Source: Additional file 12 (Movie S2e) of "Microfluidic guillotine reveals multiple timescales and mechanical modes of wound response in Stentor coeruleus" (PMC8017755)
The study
The authors cut living Stentor cells in two with a microfluidic "guillotine", follow how the cells respond and heal, and use chemical treatments to test which cell structures contribute.

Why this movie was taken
Potassium iodide (KI) was used because it had been reported to inhibit contraction of the myonemes, the contractile fibres of Stentor. This movie is part of a set checking the state of the cilia in untreated and treated cells, before and after wounding. It shows an unwounded cell treated with 1% KI for 5 min and then washed. The cilia filmed are those of the membranellar band, the dense band around the anterior of the cell used for feeding. Single panel, transmitted light, no fluorescent marker, 20x objective. Images were recorded at 5000 frames per second; the printed clock runs from 0.2 to 199.6 ms over 480 frames, so about 0.4 ms per frame in this file. Scale bar 50 µm.

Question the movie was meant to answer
What do the cilia of the membranellar band do in an unwounded KI-treated cell, and how is their activity organised along the band and over time?

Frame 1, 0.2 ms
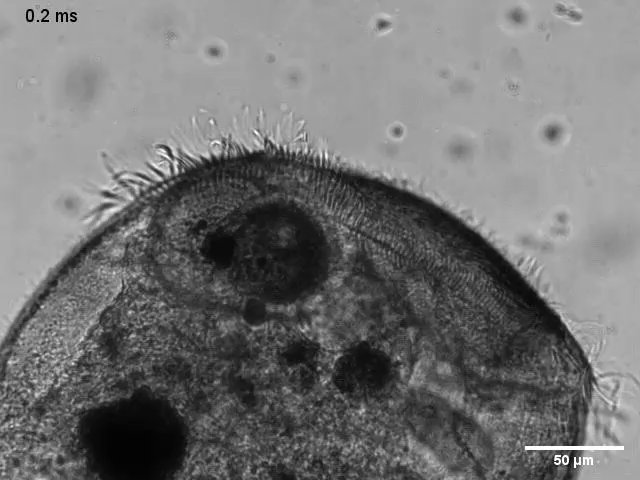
The anterior of one Stentor cell carries the membranellar band, a row of hundreds of membranelles, each a small plate of tightly packed cilia that moves as a unit. In beating cilia generally, dynein motors slide the axonemal microtubules to make a power stroke and a recovery stroke. In untreated Stentor, neighbouring membranelles beat slightly out of step, so metachronal waves run along the band and drive water and food toward the mouth. The contractile myonemes lie in the cortex beneath and are a separate machine. KI was used against them, so the movie asks whether it left ciliary beating and coordination intact.

The cell still has its cilia after KI and the wash: a dense fringe stands over the apex and long curved cilia at the far shoulder. Between these the rim bears only short hairs, probably mostly body cilia, while the band seems to turn onto the cell's face, where fine regular striations mark the repeating membranelles. The cortex is smooth and unbroken, and the dark round bodies inside are probably food vacuoles or other inclusions. Neighbouring groups differ in posture, some upright, others bent or hooked at the tip. Those differences would fit membranelles caught at successive beat phases, but disordered or stalled cilia could look similar. One instant cannot show beating; the following milliseconds must.

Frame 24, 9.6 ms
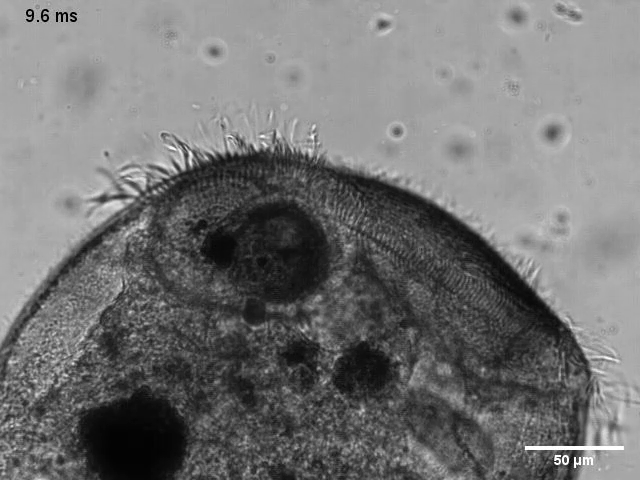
The membranelles are beating, so KI and the wash have left their dynein-driven motion working, and the stalled-cilia reading can be dropped for these groups. Within 9.4 ms, hooked cilia at the near end of the fringe unroll and swing their tips outward, while neighbours further along bend into new hooks. At the far shoulder, strongly curved cilia straighten and point away from the cell.

The beat also looks ordered. Hooked groups recur roughly every 18-24 µm along the apex, with more upright cilia between them, and this spacing persists while several crests shift about 4-6 µm toward the far shoulder. That is what a metachronal wave should look like, with each membranelle slightly later than the last, probably through hydrodynamic or cortical coupling. The shift is small, so its direction is provisional, and no full beat cycle can yet be assigned.

The cell outline and inclusions stay put, so body contraction is not moving the cilia. This quiet interval does not test whether KI blocked the myonemes.

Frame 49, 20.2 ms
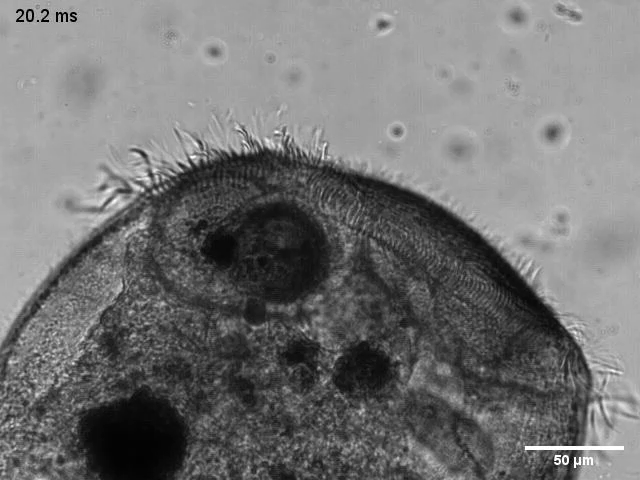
The membranellar band is passing a metachronal wave along its rim, and the provisional direction now holds up. Over 10.6 ms the crests of hooked or steeply bent cilia along the apex move stepwise toward the far shoulder by about 5-6 µm, while staying roughly 17-26 µm apart. The cilia themselves do not travel: each membranelle bends and unbends in place, slightly later than its neighbour. At the near end, where cilia had been swept low and outward, a group now stands up with a sharp hook, adding a crest behind the earlier ones. At the far shoulder, the lower cilia splay away from the cell.

This gives a wave speed of about 0.4-0.6 mm/s and, if steady, a period of roughly 35-45 ms, or 22-28 beats per second. An untreated Stentor was measured at about 16 beats per second with a wave of 0.58 mm/s (PMC7017328), so nothing here suggests a slowed band, but a full return stroke must confirm the period. Dynein activity and phase coupling between membranelles therefore probably both survive KI. The cell body stays still, so the myonemes remain untested.

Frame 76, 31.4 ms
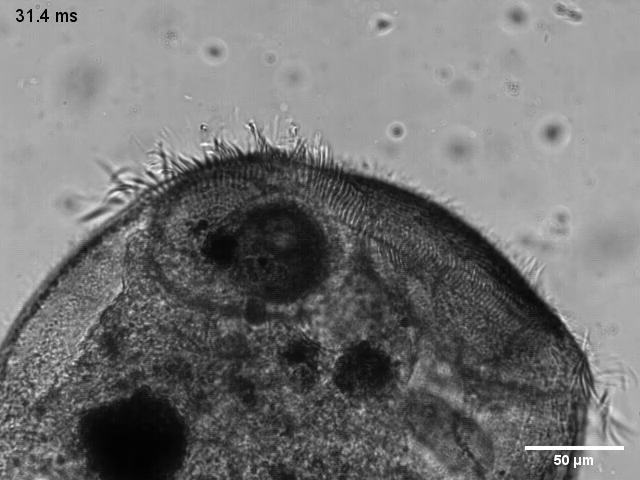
The membranellar band keeps its metachronal order, and its wave now looks like a relay. At the apex, a hooked bundle unrolls, and its tip rises and fades within a few milliseconds. About 6 ms after the first hook, a fresh one stands about 4-5 µm nearer the far shoulder, and by 31.4 ms it too is unrolling. Probably one membranelle hands the phase to its neighbour, because the crests never sweep across the gaps between them, which stay at roughly 20-25 µm, and each step is close to the 3.6 µm spacing of the striations beneath the rim.

Their average advance, about 6 µm in 11 ms, still gives roughly 0.5 mm/s and a period near 40 ms. That period remains provisional: if the same membranelles are re-hooking, the beat would be far faster, and single membranelles cannot be followed reliably here. At the far shoulder, cilia that splayed outward now trail down beside the cell, evidence of active bending there too.

Dynein motion and local phasing thus persist after KI. The body has not contracted, so the myonemes remain untested.

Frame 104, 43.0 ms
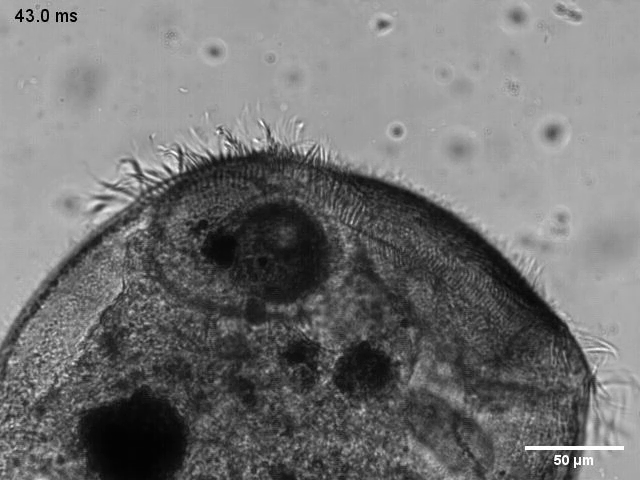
The membranellar band completes its first full beat cycle, which settles the provisional period. The apical crest pattern of the first frame returns after about 38-39 ms, roughly 26 beats per second, and hardly resembles itself half a cycle earlier. At the far shoulder, cilia that lay swept down against the cell at 31.4 ms lift off and arch outward in long curves; the arches of the first few milliseconds are back about 36 ms later, so the beat there is similar or slightly faster.

At the apex, hooks unroll and are replaced about every 6 ms, each set standing a few micrometres further along. Over 11.6 ms the crests advance about 6-9 µm, or 0.5-0.7 mm/s, and lie about 18-24 µm apart. That small step fits phase passing between neighbouring membranelles, since one membranelle re-hooking every 6 ms would not fit a 38-39 ms cycle. At the near end, a bundle arches, then flings its tip outward within about 4 ms, opposite to the wave's travel. This is a fast phase of dynein-driven bending, possibly the power stroke, though a side view cannot settle that.

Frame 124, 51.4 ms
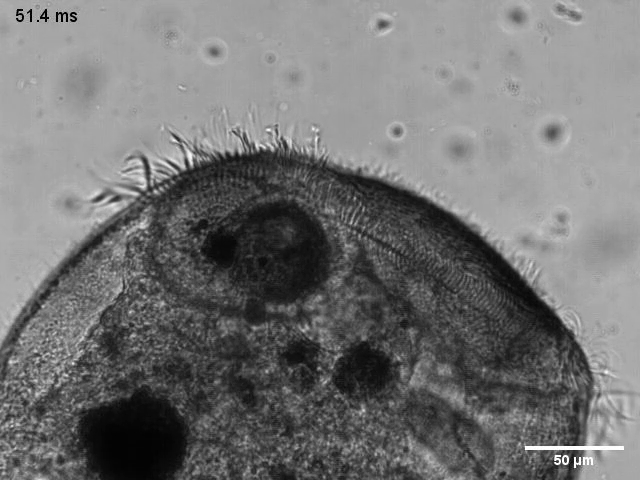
The membranellar band continues its relay at the same pace, now repeating what it did one cycle earlier. The mid-apex hook rises and straightens until about 46 ms. By 47 ms its tip fades, and a new hook stands about 5 µm nearer the far shoulder. At the near end, an arched bundle flings its tip outward by about 48 ms, then an upright bundle bends into a similar hook a few micrometres further along. The crest pattern at 51.4 ms closely matches the one about 39 ms before it.

Crests stay roughly 17-22 µm apart and advance about 4-6 µm in 8.4 ms, or 0.5-0.7 mm/s, the crest behind the apex moving a little further than the apical ones. At the far shoulder, arched cilia straighten outward, fold down and give way to fresh curls above them, the same order as after the first frame, again about 36-37 ms later.

Dynein bending and local phase coupling still operate after KI at roughly 26 beats per second; myoneme contraction remains untested.

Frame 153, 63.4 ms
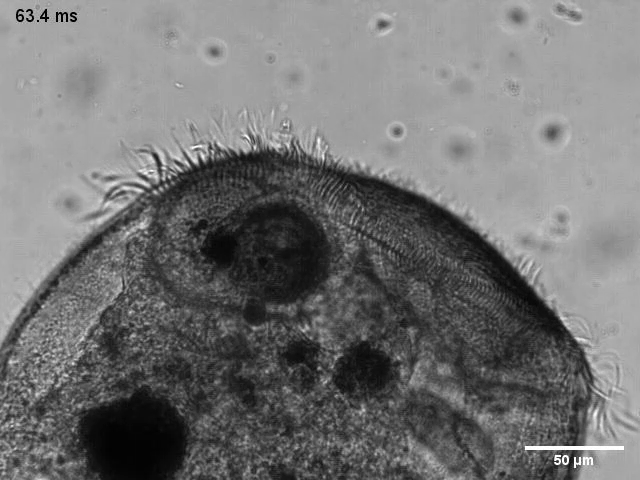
The membranellar band hands its beat from one membranelle to the next, at an unchanged pace. At the near end, an arched bundle flings its tip outward by about 55 ms. A new arch stands slightly further along by 57.6 ms, then it too unrolls outward by about 60-61 ms, and another follows by 63.4 ms. The hooked crests at mid-apex advance about 5-7 µm toward the far shoulder over 12 ms, or roughly 0.5 mm/s.

That is about 3-4 µm per 6 ms handover, close to the 3.6 µm spacing of the striations beneath the rim, so each step is probably one membranelle. With crests 18-25 µm apart, about six membranelles span one wave, and six handovers make up the 38-39 ms cycle.

At the far shoulder, curled cilia sweep down beside the cell while those above them arch outward, so active, phase-shifted bending persists there after KI. The body still does not contract.

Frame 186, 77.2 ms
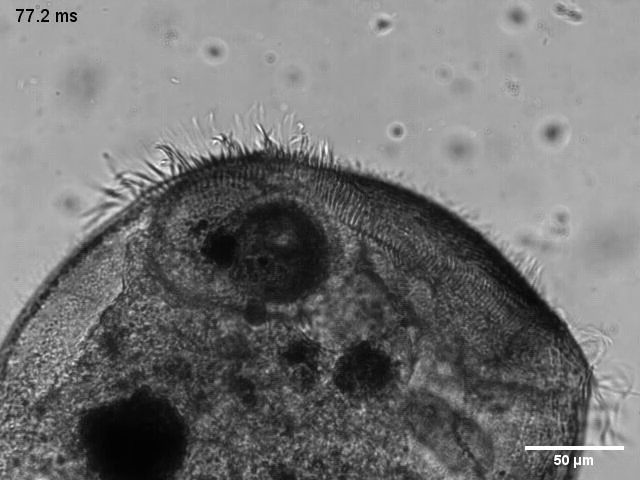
The membranellar band keeps relaying its beat, and the near end shows that single cilia and the wave move in opposite directions. A hooked bundle there unrolls and its tip swings back toward the near end by about 5-9 µm in under 5 ms. By 70 ms a new hook has formed close to where the first began. That one swings back too, and by 77 ms a third stands about 4 µm further toward the far shoulder. The handover thus still takes roughly 7 ms, far too quick for one membranelle to have completed the 38-39 ms cycle.

The crests advance unevenly, about 8 µm behind the apex and 5-6 µm over it. The faster crests also lie further apart (about 24 against 18 µm), which is what a single shared beat of about 26 per second requires: the same period, but more distance covered per beat.

At the far shoulder, upper cilia curl into loops while lower ones trail along the cell, again out of phase. Dynein-driven bending and coordination persist after KI.

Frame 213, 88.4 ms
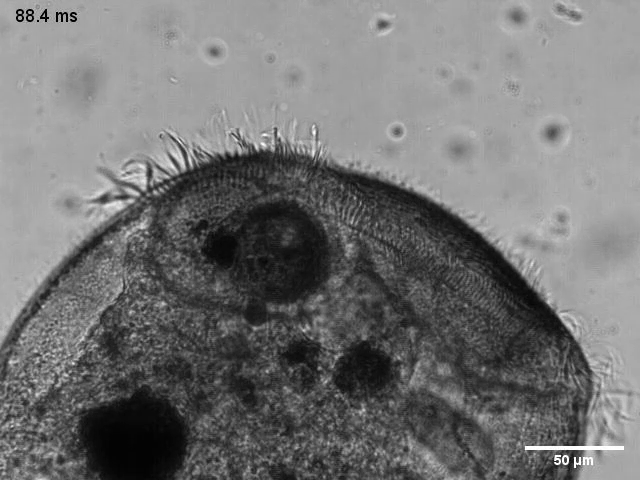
The membranellar band keeps passing its beat along, and at the near end the fast swing and the handover can be told apart. One bundle curls into a hook by about 82.6 ms, then whips its tip back toward the near end by about 9 µm in 4 ms, roughly 2 mm/s, several times faster than the wave. By 88.4 ms another arch stands about 5 µm further along. This speed and extension would fit a power stroke, with dyneins acting together across a membranelle, but water flow is not measured and a stroke out of the plane of view would be missed. In a developing Stentor band, membranelles beat across the direction of the wave (PMC7017328).

The next crest unrolls and is replaced about 3-4 µm on after some 7 ms. Crests behind the apex advance about 8 µm, those over it about 5-6 µm. The wider gaps, about 23 µm, again lie behind the apex and the narrower ones, about 17 µm, beyond it, so one beat of about 26 per second still serves both.

At the far shoulder, looped cilia open and sweep downward while those above begin to curl. Beating and phasing persist; the body does not contract.

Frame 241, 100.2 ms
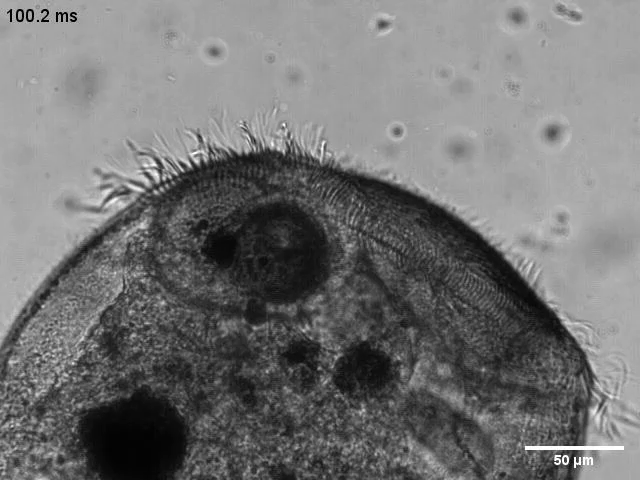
The membranellar band keeps up its relay, with the fast swing repeating at the near end. A hooked bundle at 90.6 ms unrolls and extends outward by 94.2 ms. By 96-98 ms another arch stands about 3 µm further toward the far shoulder, and its tip has swung back toward the near end by 100.2 ms. This handover of roughly 7 ms again fits one membranelle passing its phase to the next.

The crests advance unequally, as they have in earlier intervals. Those behind the apex gain about 7-8 µm in 11.8 ms and the apical ones about 5-6 µm, or roughly 0.65 against 0.45 mm/s, and the gaps are about 22 µm behind the apex and 17 µm beyond it. Because the fast and slow stretches stay in the same places, this looks like a fixed property of the band, such as closer or more foreshortened membranelles over the apex, rather than membranelles drifting in phase and being pulled back.

At the far shoulder, upper cilia arch into open loops while lower ones sweep down beside the cell. Dynein-driven, phased beating persists after KI; the uncontracted body still says nothing about myonemes.

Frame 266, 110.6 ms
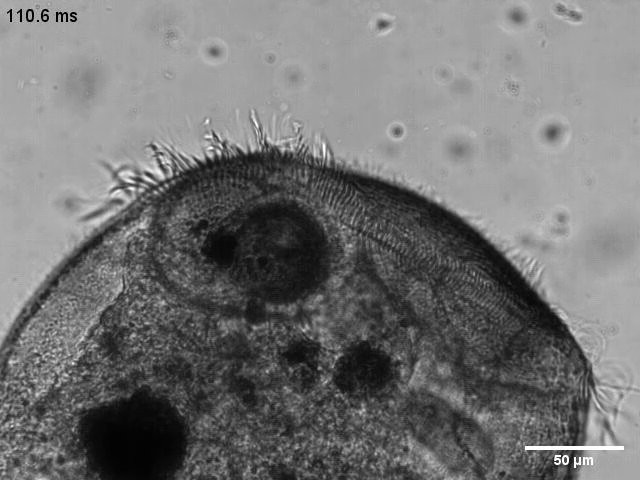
The membranellar band keeps relaying its beat, and behind the apex one bundle shows the order of the stroke. A tight hook forms by about 105-107 ms, its curled tip lifts away from the cell at 108.8 ms, and by 110.6 ms it is opening. Such a bend moving tipward along the cilium is what dynein sliding switched on progressively from base to tip would produce. In the crest behind it, an arch standing at 107.2 ms has its tip back toward the near end by 110.6 ms, a fast swing of the kind seen at the near end, though side-on it cannot be named as a power stroke.

The crests as a whole advance about 5-6 µm, or 0.45-0.55 mm/s. A single tip compared at different stages of its stroke can seem to move much further, so whole crests are the better measure. With gaps of about 19-25 µm and the 38-39 ms repeat, roughly 26 beats per second still holds.

At the far shoulder, a loop opens into a long cilium pointing outward while those above remain curled. The cell stays uncontracted.

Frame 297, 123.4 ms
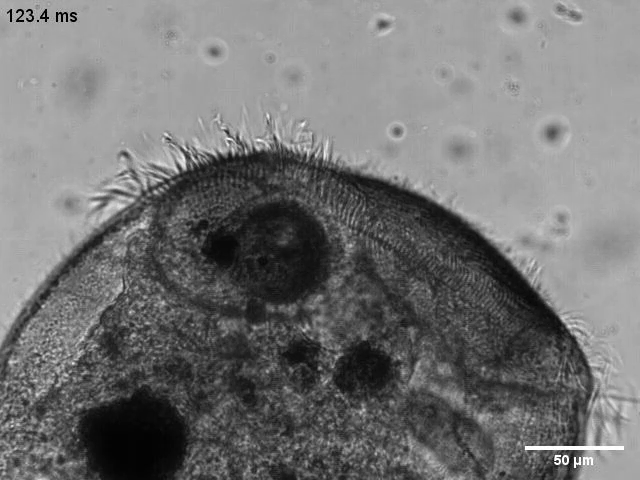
The membranellar band keeps handing its beat along, and the near end shows why crest speeds are easily misjudged. A bundle arches there at 112.6 ms, unrolls, and its tip swings back toward the near end by 116.8 ms. By 119 ms mostly splayed cilia remain, then a matching arch forms at about 121 ms, some 4 µm further along. Compared at the same stage of the stroke, the wave there moves at about 0.5 mm/s. Comparing crests at different stages gives 10 µm over the interval, because the tips' own swing is added in.

The next crests advance about 7-10 µm in 12.8 ms and lie roughly 17-23 µm apart, still consistent with one beat of about 26 per second.

At the far shoulder, loops collapse and cilia trail down beside the cell, while those above fan into fresh arches. Dynein bending and phase coupling thus continue after KI; the cell remains uncontracted.

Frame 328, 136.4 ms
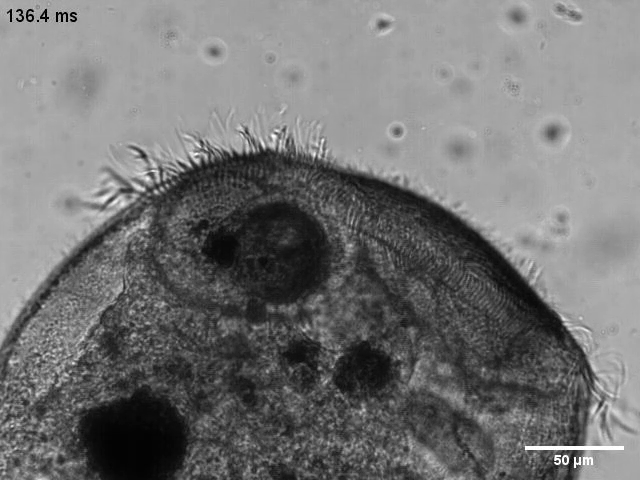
The membranellar band passes its beat along at an unchanged pace, and the near end shows three successive members of the relay. The arch seen at 123.4 ms unrolls by about 125.6 ms, leaving splayed cilia. A matching arch stands about 4 µm further along by about 129 ms, extends its tip back toward the near end by 131-132 ms, and is succeeded by another about 4 µm on at 134-135 ms. Handovers of about 6 ms over 4 µm give roughly 0.6 mm/s, and each step is again close to one membranelle.

The crests as a whole advance about 6-7 µm in 13 ms, with gaps of about 25 µm behind the apex narrowing to 18 µm beyond it. The pattern at 136.4 ms closely matches the one about 39 ms before, so the beat stays near 26 per second.

At the far shoulder, arched cilia open into a broad loop while lower ones sweep down beside the cell. Dynein-driven beating and phase coupling persist after KI; with no contraction, myonemes remain untested.

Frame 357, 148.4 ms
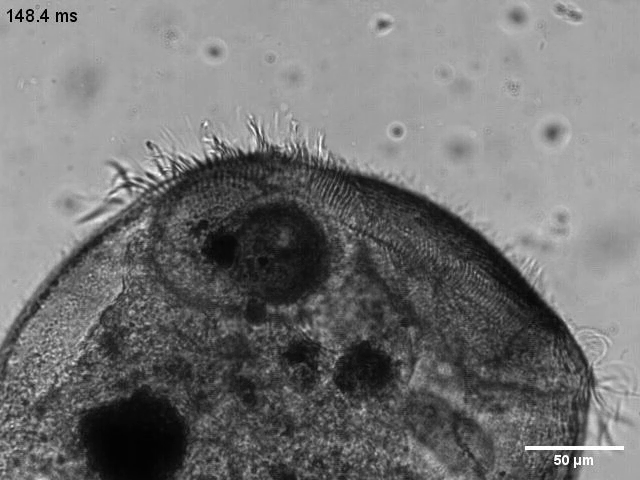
The membranellar band keeps relaying its beat, and behind the apex one bundle shows a bend travelling toward the ciliary tip. A tight loop lying low over the rim at 144.2 ms is lifted about 8 µm by 148.4 ms, near 2 mm/s, as dynein sliding spreading from base to tip would do. In many other cilia such unrolling completes the recovery stroke, so the fast swing need not all be a power stroke; this side view may combine both.

The same raised-tip posture recurs after about 7-8 ms, roughly 5-6 µm further along in this crest but only about 3 µm in the one behind. Whole crests advance about 5-7 µm in 12 ms, or 0.4-0.55 mm/s, and with gaps of about 19-24 µm the 38-39 ms cycle is unchanged.

At the far shoulder, upper arches tighten into a loop while the earlier broad loop opens outward. Phased beating persists after KI, and the cell does not contract.

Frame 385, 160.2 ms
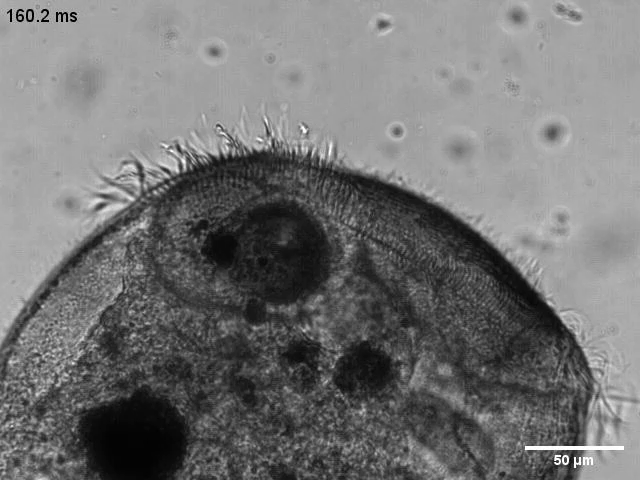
The membranellar band keeps its beat phase-ordered: every crest moves toward the far shoulder by about 5-8 µm in 11.8 ms, and none merges or drops out. At the near end, a bundle bends into a broad arch by 152.2 ms, then unrolls and throws its tip back about 9 µm in 4 ms. Splayed cilia remain at 158 ms, and a similar arch stands about 4 µm further along at 160.2 ms. If one membranelle were re-arching every 8 ms it would beat about 125 times per second, implausibly fast for cilia and far from the 38-39 ms cycle, so this is a handover to later-phased neighbours.

Behind the apex, a raised tip recurs after 8 ms only about 3 µm on. The crests behind the apex again outpace the apical ones (roughly 0.65 against 0.5 mm/s) and again have the wider gaps (about 22 against 19 µm). Since the beat period is the same in both stretches, these are steady local differences in wavelength, and no phase slip is visible.

At the far shoulder, the tight loop opens into fanned cilia while lower ones trail down. Dynein motion and coupling persist after KI.

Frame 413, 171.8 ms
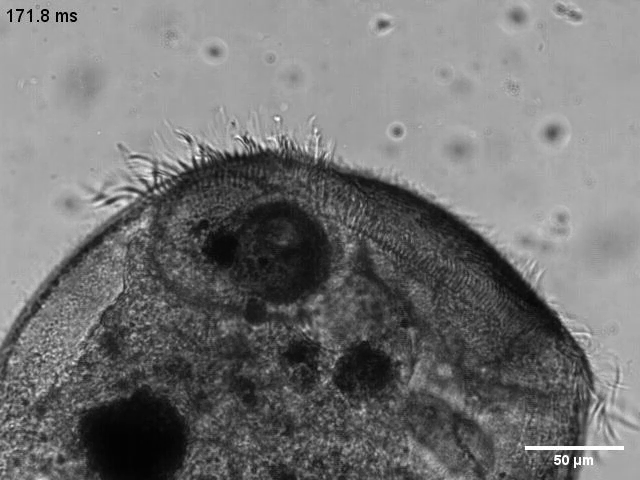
The membranellar band repeats its stroke almost unchanged from one handover to the next, so its phase coupling looks steady here. At the near end, a broad arch tightens into a hook by 162.2 ms and throws its tip back about 9 µm by 163.8 ms, leaving splayed cilia. An equivalent arch, hook and raised tip follow at 168.0, 169.6 and 171.8 ms. Each stage recurs after 7-8 ms, about 4 µm further toward the far shoulder. Three matched stages thus agree on roughly 0.5 mm/s, while the tips again swing back near 2.5 mm/s.

The apical crests advance about 5-7 µm and the one behind them about 9 µm, though that one is caught at a different stage. With gaps mostly 18-27 µm, this interval favours about 18-28 beats per second.

At the far shoulder, curled cilia straighten while lower ones splay down and outward. Dynein-driven bending and its coordination persist after KI; the cell body stays still.

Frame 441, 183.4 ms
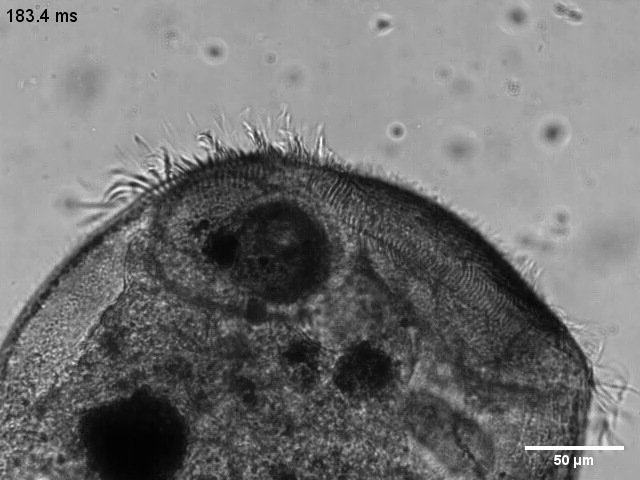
The membranellar band is feeding a new crest into its near end while the older crests move on. There the lowest cilia, splayed outward at 171.8 ms, have bent into a stack of nested arches by 181-183 ms. Such graded curvature in neighbours is what successive membranelles at slightly later phases would look like. Whether the wave starts here or arrives from out of view cannot be told.

In the crest ahead, arch, hook and raised tip follow between about 173 and 177 ms, then recur 6 ms later about 4 µm nearer the far shoulder, roughly 0.6 mm/s. The raised tip in the next crest recurs after 6 ms about 5 µm on. The gaps are about 25 µm behind the apex and 18 µm beyond it, as one and two cycles earlier, so about 26 beats per second still fits.

At the far shoulder, some cilia extend outward while lower ones trail. Beating and phasing persist after KI, without contraction.

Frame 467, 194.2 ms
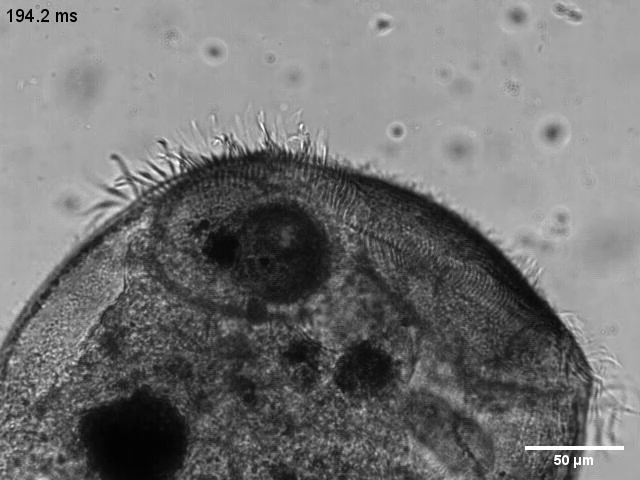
The membranellar band turns the stack of graded arches at its near end into a full crest, which supports reading them as neighbouring membranelles at successive phases. The lower arches tighten and unroll outward by about 187-189 ms. Those just ahead, still arching at 190.6 ms, curl into a tight hook at 192.6 ms, whose bend opens by 194.2 ms as the tip swings back about 4 µm, again near 2 mm/s. The hook recurs after some 6-7 ms, roughly 4-5 µm nearer the far shoulder.

The next crest hands over its raised tip in a similar time. Crests behind the apex advance about 6-7 µm and apical ones 4-5 µm, with gaps of about 19-22 µm, so the 38-39 ms cycle continues into its fifth repeat.

At the far shoulder, upper cilia curl into a loop near 187 ms, then fan outward while lower ones trail. Active dynein bending and phase order persist after KI; without any contraction, the myonemes remain untested.

